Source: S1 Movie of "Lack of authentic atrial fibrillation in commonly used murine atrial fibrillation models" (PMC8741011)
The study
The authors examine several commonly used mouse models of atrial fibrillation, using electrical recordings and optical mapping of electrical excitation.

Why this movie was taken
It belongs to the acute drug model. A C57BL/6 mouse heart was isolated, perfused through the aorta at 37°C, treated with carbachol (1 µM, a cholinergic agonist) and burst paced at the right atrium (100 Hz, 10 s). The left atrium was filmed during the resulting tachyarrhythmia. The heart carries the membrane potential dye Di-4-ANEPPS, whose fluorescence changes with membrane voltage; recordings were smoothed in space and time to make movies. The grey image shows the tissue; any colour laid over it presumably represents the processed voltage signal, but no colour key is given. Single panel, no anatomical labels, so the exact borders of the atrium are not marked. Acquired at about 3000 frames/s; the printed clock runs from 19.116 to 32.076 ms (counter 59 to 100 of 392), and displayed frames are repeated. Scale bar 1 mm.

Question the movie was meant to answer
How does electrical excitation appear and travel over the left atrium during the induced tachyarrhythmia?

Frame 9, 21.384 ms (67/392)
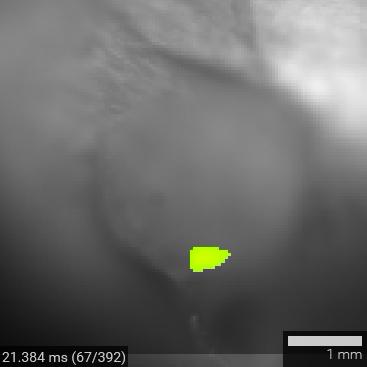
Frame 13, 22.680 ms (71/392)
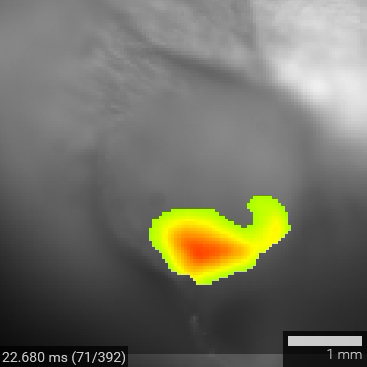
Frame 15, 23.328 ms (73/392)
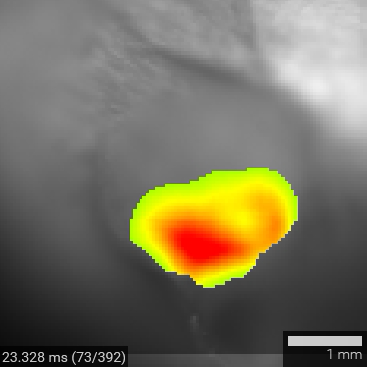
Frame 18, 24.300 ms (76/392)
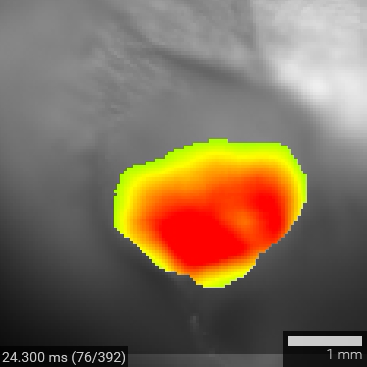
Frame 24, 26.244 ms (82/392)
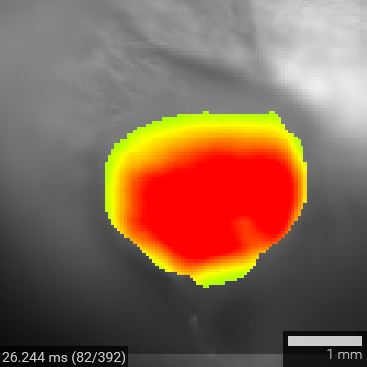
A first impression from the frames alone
The middle of three waves is slow and weak, suggesting beat-to-beat alternation near the limit of recovery. My summary of the full recording measured the second wave crossing the body at about 0.2 mm/ms, against about 0.4 mm/ms for the first and third. Its signal was weaker in much of the lobe, although its entry site and route were nearly the same. The contact sheets show only the first wave. Conduction velocity and upstroke size are known to fall when sodium channels have not fully recovered. A strong-weak-strong sequence at nearly constant cycle length would therefore fit alternation, or a weak beat after incomplete recovery. Alternation can precede block and wavebreak, so an orderly rhythm on this surface could still be close to instability. The caution is that there are only three beats, and a weaker signal crosses a fixed threshold later, which would also look slow.

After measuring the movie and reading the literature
One slow, weak wave, but no proven alternation
In a drug-treated mouse heart racing at about 50 beats per second, one of three filmed waves crossed the left atrium at half speed with a smaller signal, but a longer trace in the paper does not show slow beats taking turns with fast ones.

First, what could not be tested. The movie is a thresholded, colour-clipped, filtered rendering of three beats. There was no raw trace, no paced recovery curve and no motion control, so the cause of what follows is unproven.

The observation holds for 1 of 3 waves. Timed by the steepest rise at each spot, the middle wave crosses the lobe at 0.285 mm/ms against 0.59 and 0.57, with non-overlapping bootstrap intervals. Fixed thresholds, each beat's own half height and peak times agree on a factor of about two. The wave is also weaker: 12% of spots saturate against 68% and 50%. Some measurements go the other way. In the lower lobe at the lowest threshold the third wave is the slowest, and falling-edge speeds of waves 1 and 2 overlap. The front's spatial gradient is nearly constant while the upstroke halves, so slow and weak are one finding; optical upstrokes are known to follow conduction speed (PMC6798176).

A second heart (S2) also has 1 of 3 waves slow and weak: 0.39 against 0.58 and 0.65 mm/ms by steepest rise, without colour clipping. Its cycle is about 37 ms, or 27 Hz, unlike the ~50 Hz of the text, and its other two waves are alike. The controls hold too few beats to compare.

Alternation is not supported. Fig 1G appears to plot this same 127 ms record, and its peaks match the movie's waves within about 1.5 ms. Read by hand, 2 of 6 rises are slow, beats 3 and 6, three apart. Trough-to-peak heights do not alternate. Peak heights zigzag for six beats, which chance gives 17% of the time, and the seventh breaks the run.

Incomplete recovery remains possible but unproven. The cycle is near the refractory period, wave 2 reached the entry early, and both slow beats in Fig 1G follow a drawn-out decay. Against it, equal visible rest preceded slow wave 2 and fast wave 3 in mid-lobe, the slow beats have the longest peak-to-peak intervals, and S2 slows at a much longer cycle. A uniform baseline drift is rejected; local motion is not, since no uncoupler is mentioned.

The paper calls the rhythm regular, shows one activation map and plots the odd beat without comment. S1 Fig and S1 Table concern other experiments. Rate-dependent conduction in mouse atria has been measured under pacing (PMC10834649). What is left is a new instance, in two hearts and six filmed waves, of a known kind of behaviour.

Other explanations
1. Period-2 alternation (0.1). For: strong-weak-strong in S1; peak heights of beats 1-6 in Fig 1G alternate (320, 350, 258, 328, 303, 332), which six random values do 17% of the time. Against: beat 7 is tallest (over 365, clipped); rise times and trough-to-peak heights (413, 326, 373, 399, 361, 420) do not alternate; S2 waves 2 and 3 are alike. Seven beats at one point is a short series.
2. Late threshold crossing of a weak signal as the whole cause (0.05). Against: own-height, maximum-slope and peak timing keep the difference in both hearts. The constant spatial gradient means speed and upstroke are not separable.
3. Motion, baseline or filter effect (0.2). For: no uncoupler is mentioned for these hearts, signals were filtered and smoothed over 9-13 pixels, the still grey image hides motion, and a uniform drift would lower slope and apparent speed at an unchanged gradient. Against: at 45-46 ms wave 2 rises too slowly in mid-lobe (negative drift needed) while its entry falls too slowly (positive drift needed). Non-uniform motion is untested.
4. A hidden extra deflection that resets recovery (0.15, overlaps the main explanation). For: in Fig 1G it fuses into a shoulder before slow beats 3 and 6. Against: it is below the movie threshold, cannot be mapped, and may itself be motion or filtering.

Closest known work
Nearest: PMC10834649 (opened, passages): optical mapping of mouse atria, conduction velocity and rise time measured against pacing interval, compared at 100 and 40 ms. Same: mouse atrium, rate-dependent conduction. Differs: pressure-overload mice, controlled pacing, averages, no carbachol, no single beats in an arrhythmia.
PMC6798176 (opened, passages): optical upstroke velocity tracks conduction velocity in intact hearts; explains why slow front and slow upstroke come together. Caused by drugs or ischaemia, not by single beats.
PMC7607254 (opened, passages): mouse left atrium, Di-4-ANEPPS, pacing 150-50 ms; premature beats change wave shape; alternans in guinea pig. No conduction speed per beat near 20 ms.
PMC8971487 (opened, passages): shorter cycles slow conduction through reduced sodium channel availability, shown in guinea pig.
PMC8741011 (source, opened): plots the trace, does not analyse beats.
PMC6737394 (abstract only): acetylcholine delays human atrial activation.
Left as new: single slow beats within an induced cholinergic tachyarrhythmia reported as regular, in two hearts. Ten searches; absence in print is not proven.

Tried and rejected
Late threshold crossing as the whole cause, in S1 and S2. Uniform added baseline. Shorter visible local interval gives the slower wave: fails for wave 3 at the entry and in mid-lobe. Alternation across the seven beats of Fig 1G. S3 and S6 as beat-to-beat controls: too few beats. Skipped or repeated frames: the printed clock advances about one count per decoded frame through waves 2 and 3, within small rounding.

